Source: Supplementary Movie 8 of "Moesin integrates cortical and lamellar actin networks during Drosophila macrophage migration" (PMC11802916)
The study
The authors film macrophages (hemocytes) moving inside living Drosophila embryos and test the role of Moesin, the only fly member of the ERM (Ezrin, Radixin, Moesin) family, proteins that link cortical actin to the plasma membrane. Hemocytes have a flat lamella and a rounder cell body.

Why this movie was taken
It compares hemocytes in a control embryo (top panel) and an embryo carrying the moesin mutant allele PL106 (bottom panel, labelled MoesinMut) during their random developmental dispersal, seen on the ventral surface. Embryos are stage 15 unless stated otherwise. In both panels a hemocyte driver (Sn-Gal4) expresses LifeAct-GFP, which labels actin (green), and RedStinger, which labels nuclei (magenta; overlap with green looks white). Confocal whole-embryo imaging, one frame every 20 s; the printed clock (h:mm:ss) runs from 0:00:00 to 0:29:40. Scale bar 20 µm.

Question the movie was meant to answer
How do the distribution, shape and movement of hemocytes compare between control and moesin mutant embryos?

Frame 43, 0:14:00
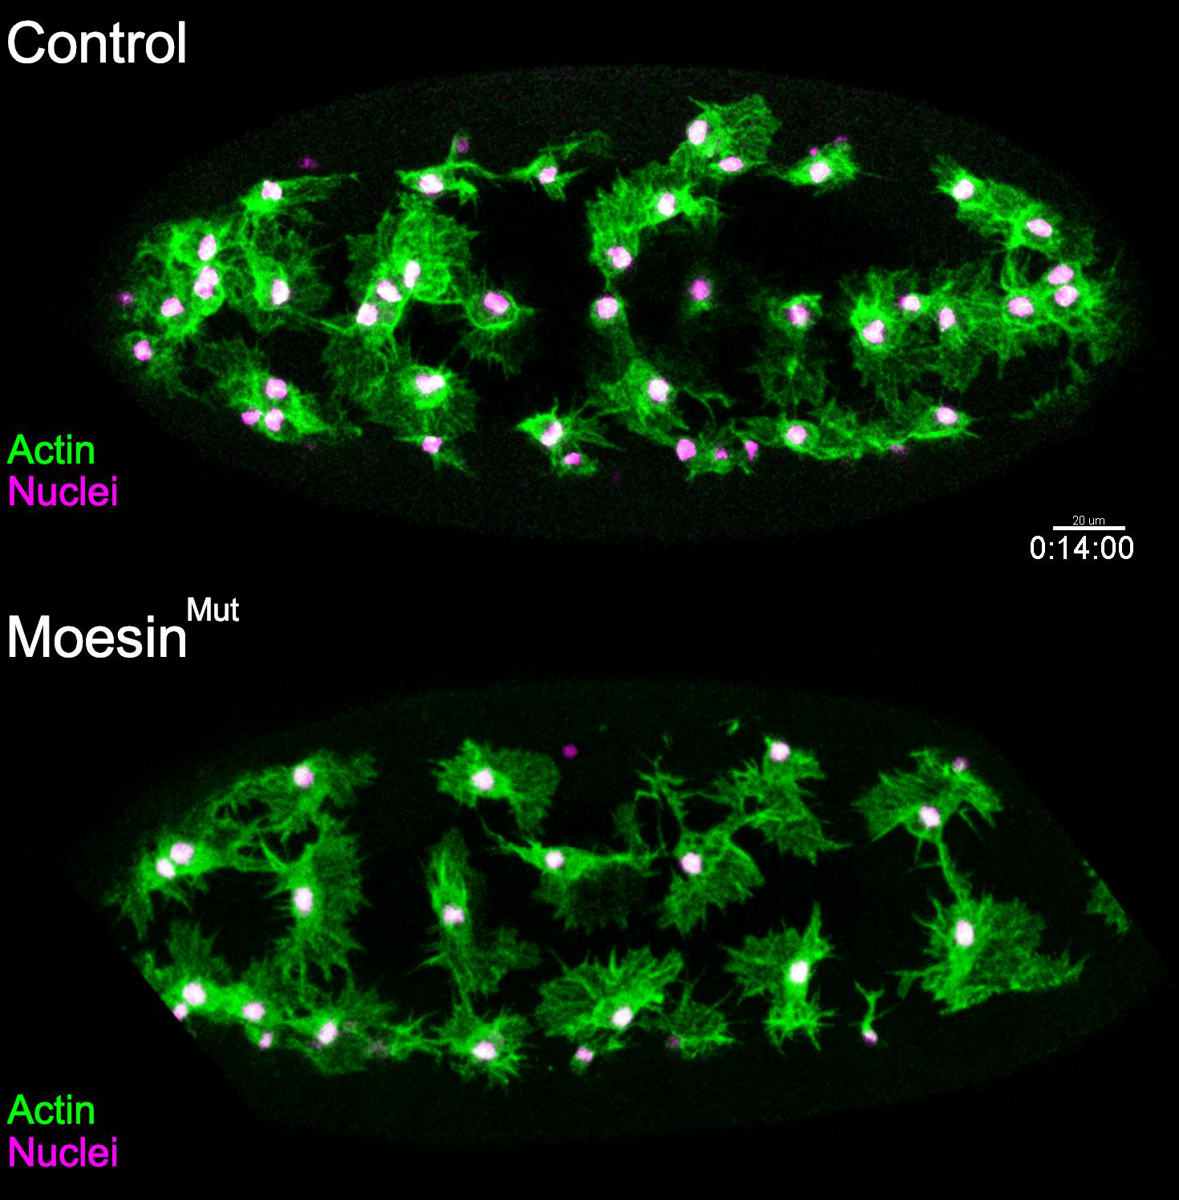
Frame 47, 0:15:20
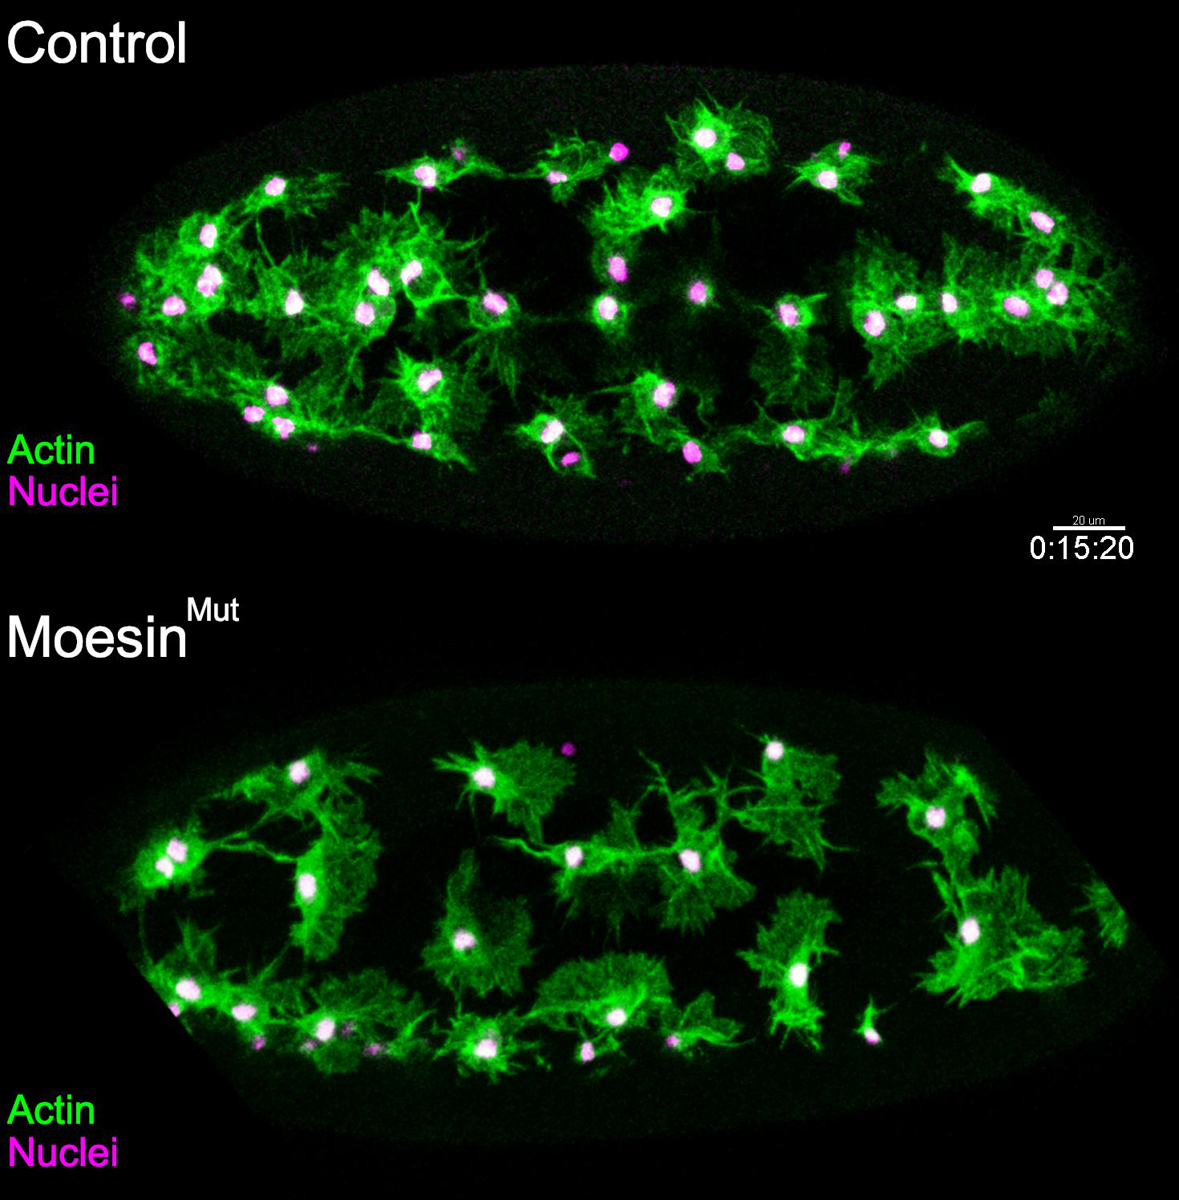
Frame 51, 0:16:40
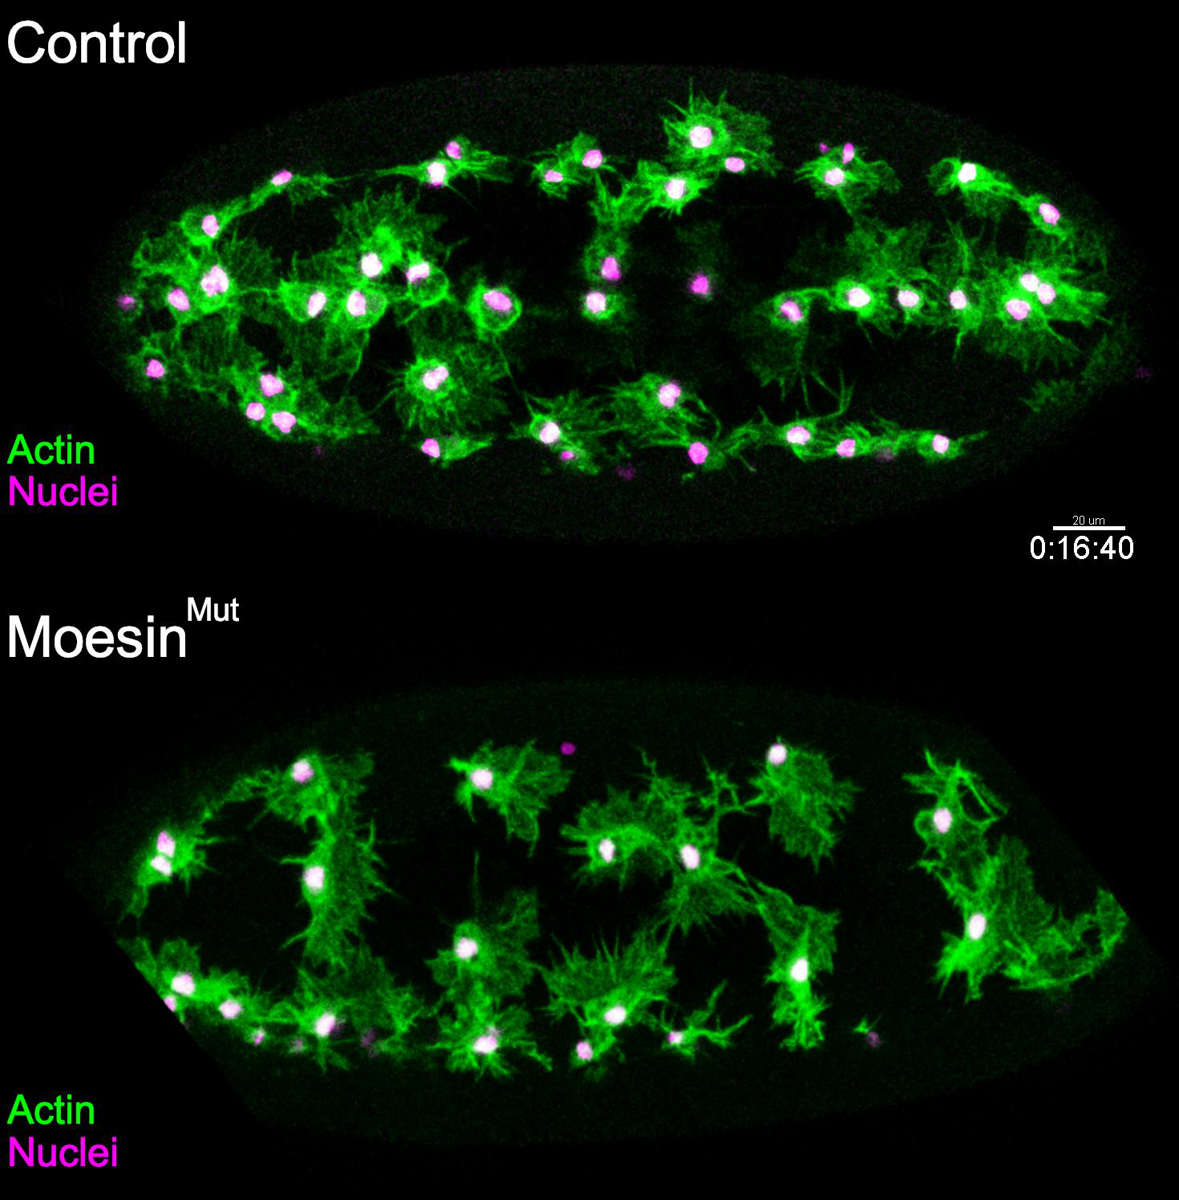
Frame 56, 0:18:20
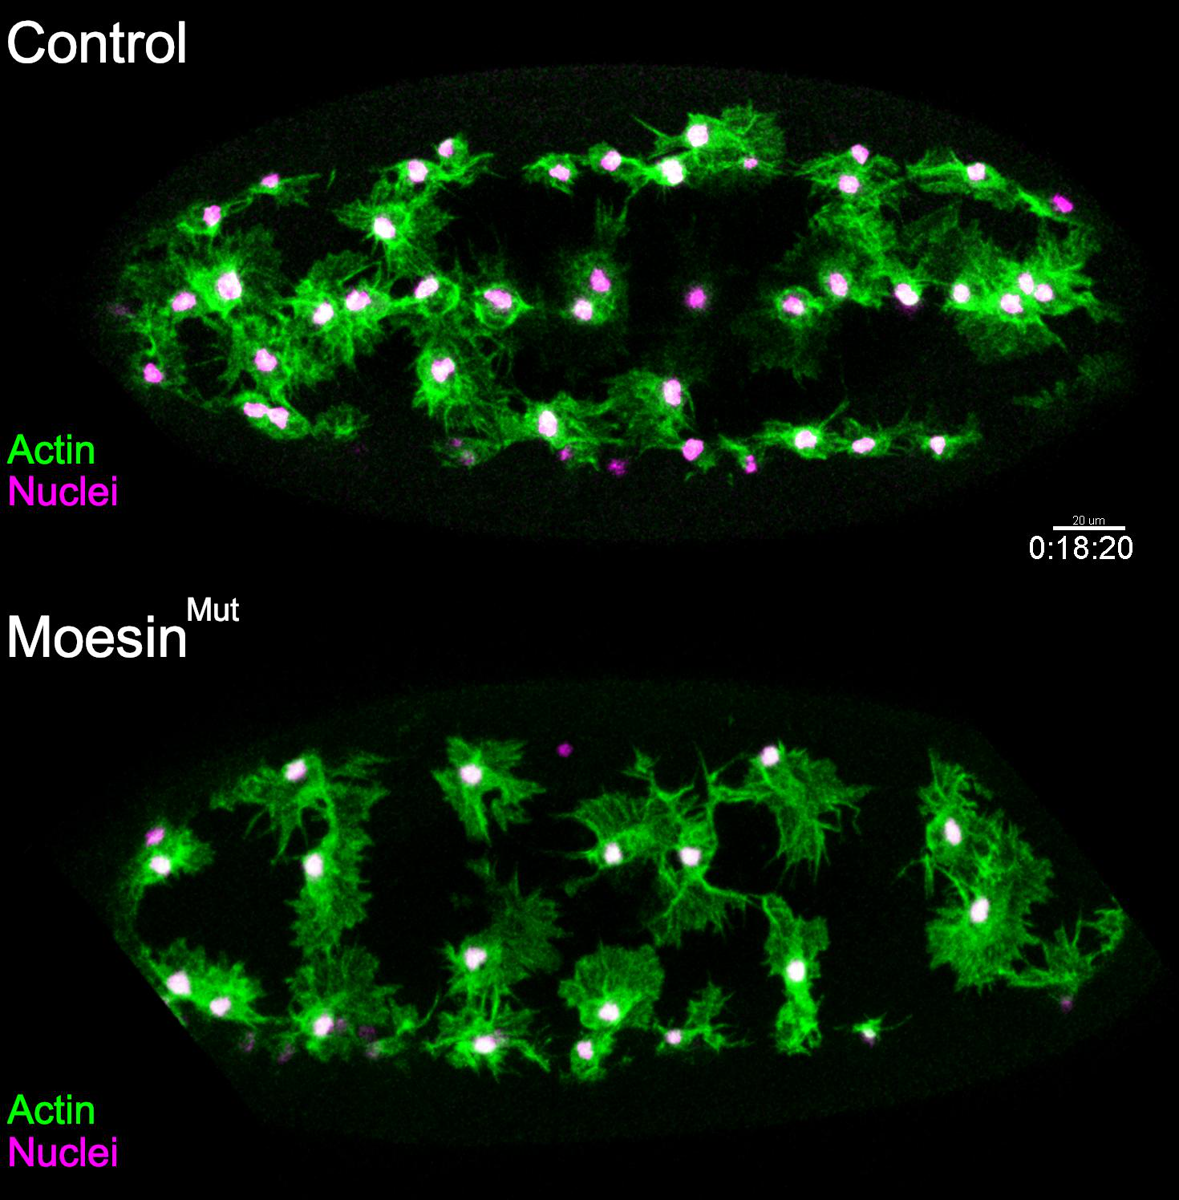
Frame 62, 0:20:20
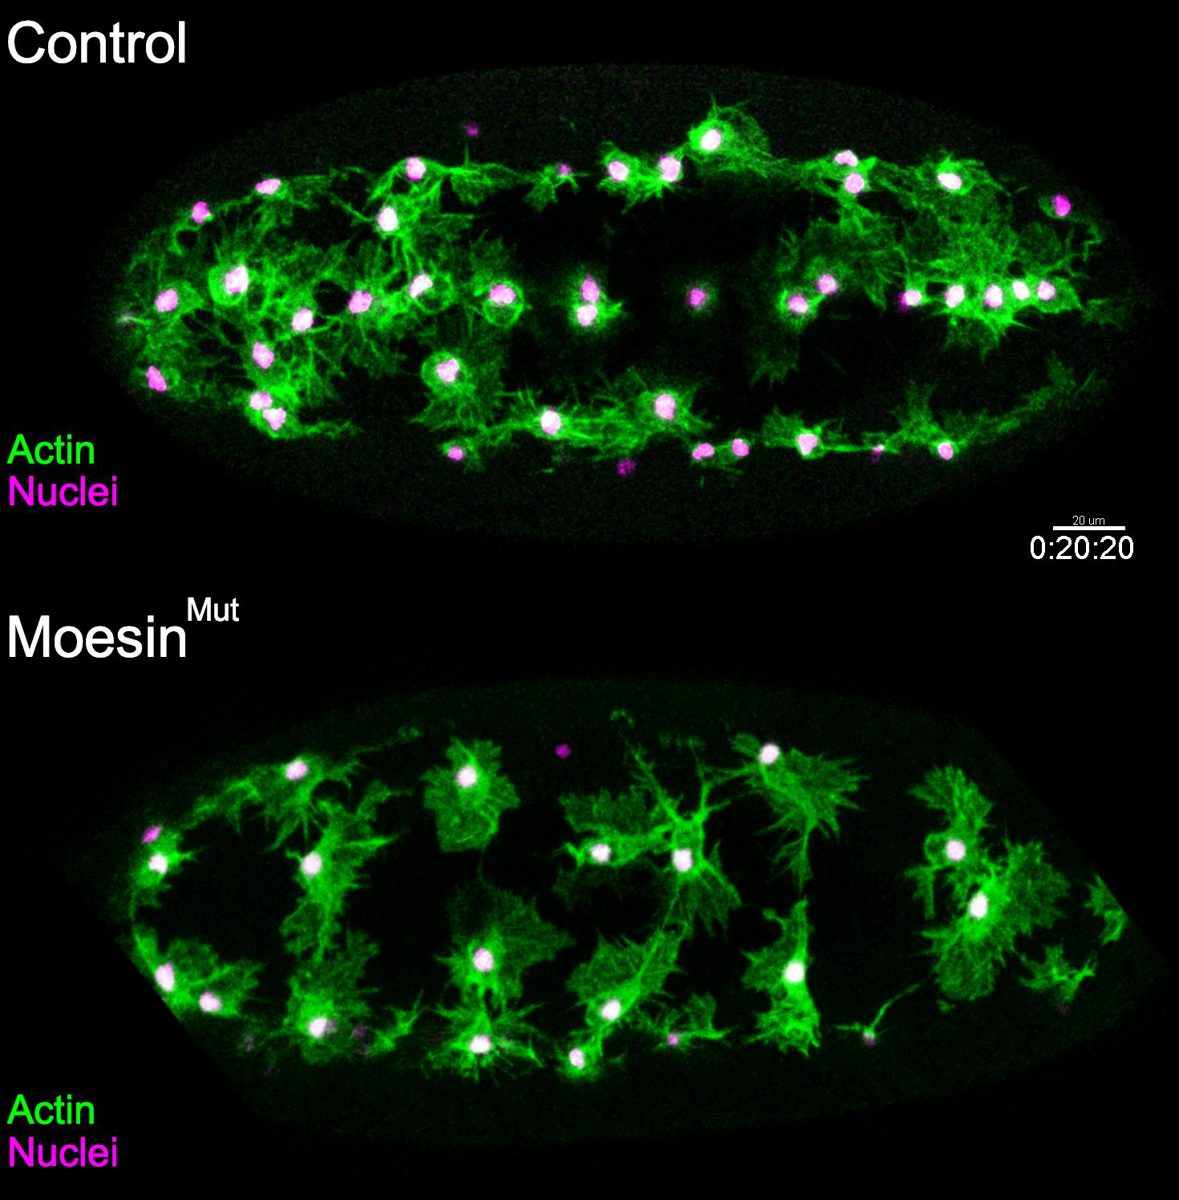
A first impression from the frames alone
A mutant hemocyte keeps a thick stalk on one side and a fan on the other without advancing. Seen: from about frame 41 the nucleus stays within roughly one nuclear diameter. The cell is first a narrow transverse strip. By frames 77-90 it is mushroom-shaped, with a spread fan facing inward, the nucleus at the junction and a dense actin stalk toward the flank. Notes mention the fan forming with a still nucleus, but not the long-lived opposing stalk. Established: ERM proteins link cortex to membrane, and in other leukocytes they concentrate at the rear. Inference: failed release or contraction of the rear could hold the cell body while the front keeps protruding, a specific way to uncouple lamella from travel. The stalk could instead be a second front or an attachment to an unseen flank neighbour.

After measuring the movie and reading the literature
A stalled mutant macrophage with two opposing arms
In a fly embryo lacking Moesin, one immune cell barely moved for 16 minutes while spreading in two opposite directions, and the "stalk" on one side was a second spread front that narrowed only in the last few minutes.

What this movie cannot test comes first. It records actin and nuclei only, in one embryo per genotype, and ends before the stalk's fate is known. No cause can be shown, and the close description rests on one cell.

A well-moving hemocyte keeps one broad lamella in front and its rounded body behind. The first reader picked out a moesin mutant cell whose nucleus stayed put while a fan spread on one side and a thick stalk held on at the other, and suggested that the rear had failed to let go.

The stall is real. For 16 minutes the nucleus stayed within 2.4 µm of its mean position, after moving three to four times faster at the start. The two-sided shape is real too: a search of both panels, not told about this cell, returned it as the longest two-armed run, 44 of 46 frames.

The stalk is not what it seemed. For most of the interval the flank arm is a second lamella, wide and spiky. It is broadest near frame 66, when the opposite side is small; then it thins from 62 to 23 px while the inner fan grows. The compact stalk lasts about the final three minutes.

The better reading is two opposing fronts, one beginning to lose. The paper already reports the population version: lower lamellar polarity, and protrusions less tied to travel. The single mutant cell in Movie 11 also has opposing lamellae.

Several results limit this. Two arms do not always mean a stall: two of the five longest two-armed mutant runs belong to cells that travelled. In the last minutes the inner fan dominates, yet the nucleus advances only about 2 px while the arm tip stays fixed, so some tethering then is possible. A touch with a neighbour at about frames 76-79 may also have hastened the collapse. Against failed contraction, the paper's legend reports unchanged cortical myosin-II.

Nor is the still nucleus shown to be a mutant trait: 2 of 25 control and 3 of 18 mutant nuclei were about as still. Two-armed shapes make up 37.6% of isolated mutant cell-frames and 27% in control, but control is more crowded.

What is left is small. Two of 18 tracked mutant cells draw a lamella into a dense arm at the very end. Timing how long such arms take to be absorbed, in many isolated cells of both genotypes, would settle it.

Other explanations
1. Failed rear release or contraction (first reader): about 15-20%, mainly for the last 3-4 min. For: fixed tip, dense late arm, and almost no advance in frames 77-90 although the inner fan dominates. Against: the arm was a wide active lamella until about frame 79, the compact phase is only about 3 min, and the legend of Supplementary Fig. 3b reports cortical myosin-II unchanged in the mutant (7 control, 9 mutant cells), though that does not test this arm.

2. Contact-induced collapse of the flank lamella: about 15%, compatible with the main reading. For: at about frames 76-79 it appears to touch a process of the left neighbour and then narrows (1 event, by eye). Against: narrowing had begun by frame 75 (62 to 51 px), and hemocyte contact retraction is normally a fast recoil and is perturbed in the mutant.

3. Arm belongs to a hidden flank cell: under 5%. Gamma-stretched images show it continuous with the body and no second nucleus at base or tip.

4. Foreshortening or projection at the curved flank: about 5%; not tested, no z data.

5. Not Moesin-specific: open and cannot be settled here (1 embryo per genotype). Still nuclei: 2 of 25 control (one of them out of focus) versus 3 of 18 mutant with Rmax at most 11.2 px; Rmax does not differ (p=0.87). A control flank cell keeps a fan and a nearly still nucleus but has no stalk. Two-armed isolated cell-frames: 354 of 1,310 control (27%) versus 555 of 1,476 mutant (37.6%), longest runs 33 and 46 frames; crowding shortens arms in control, and cell-frames are not independent.

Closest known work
Nearest: PMC11802916 (source; opened): same mutant and cells, with population loss of polarity and of extension/motion coupling. What is left as new is only a description of one stalled two-armed cell over time and its late thinning arm.

PMC4398973 (opened at passages): hemocyte lamella retraction and repolarisation after collision; differs in fast recoil followed by movement.

PMC5695906 (opened at passages): laminin-mutant hemocytes have slower migration and less persistent lamellipodia; a different gene.

PMC11535515 (opened at passages): ERM triple-knockout mouse macrophages migrate normally and ruffles retract at the same rate; another species.

PMC3744071 (opened at passages): integrin-complex knockdown slows hemocytes; no stalk in the passages read.

PMC4900667 (opening only; not opened): membrane tension limits secondary fronts in neutrophils.

PMC2928276 (opening only; not opened): T cells with multiple lamellipodia and no uropod, inhibited migration.

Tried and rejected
Flank neighbour owning the arm: rejected by gamma-stretched frames. Frozen or spliced frames: only frames 1 and 2 of the mutant panel repeat. Nuclear stillness as a mutant trait: Rmax does not separate genotypes (p=0.87), although 60-s displacement does (median 6.28 versus 4.54 px; 33 and 19 tracks, one embryo each; p=0.0005), in line with the paper's speed result, so the tracking can detect a known difference. The p value treats tracks as independent. "Two arms cause the stall": not upheld, as two of the five longest two-armed mutant runs travelled. Letters of the scale label detected as control nuclei in a check were removed in a check. A stricter shape search on every third frame gave 33 of 375 control (8.8%) and 63 of 409 mutant (15.4%): same direction, but threshold dependent. No similar stalk was noticed in the control crops viewed, which is not an exhaustive or blind count.

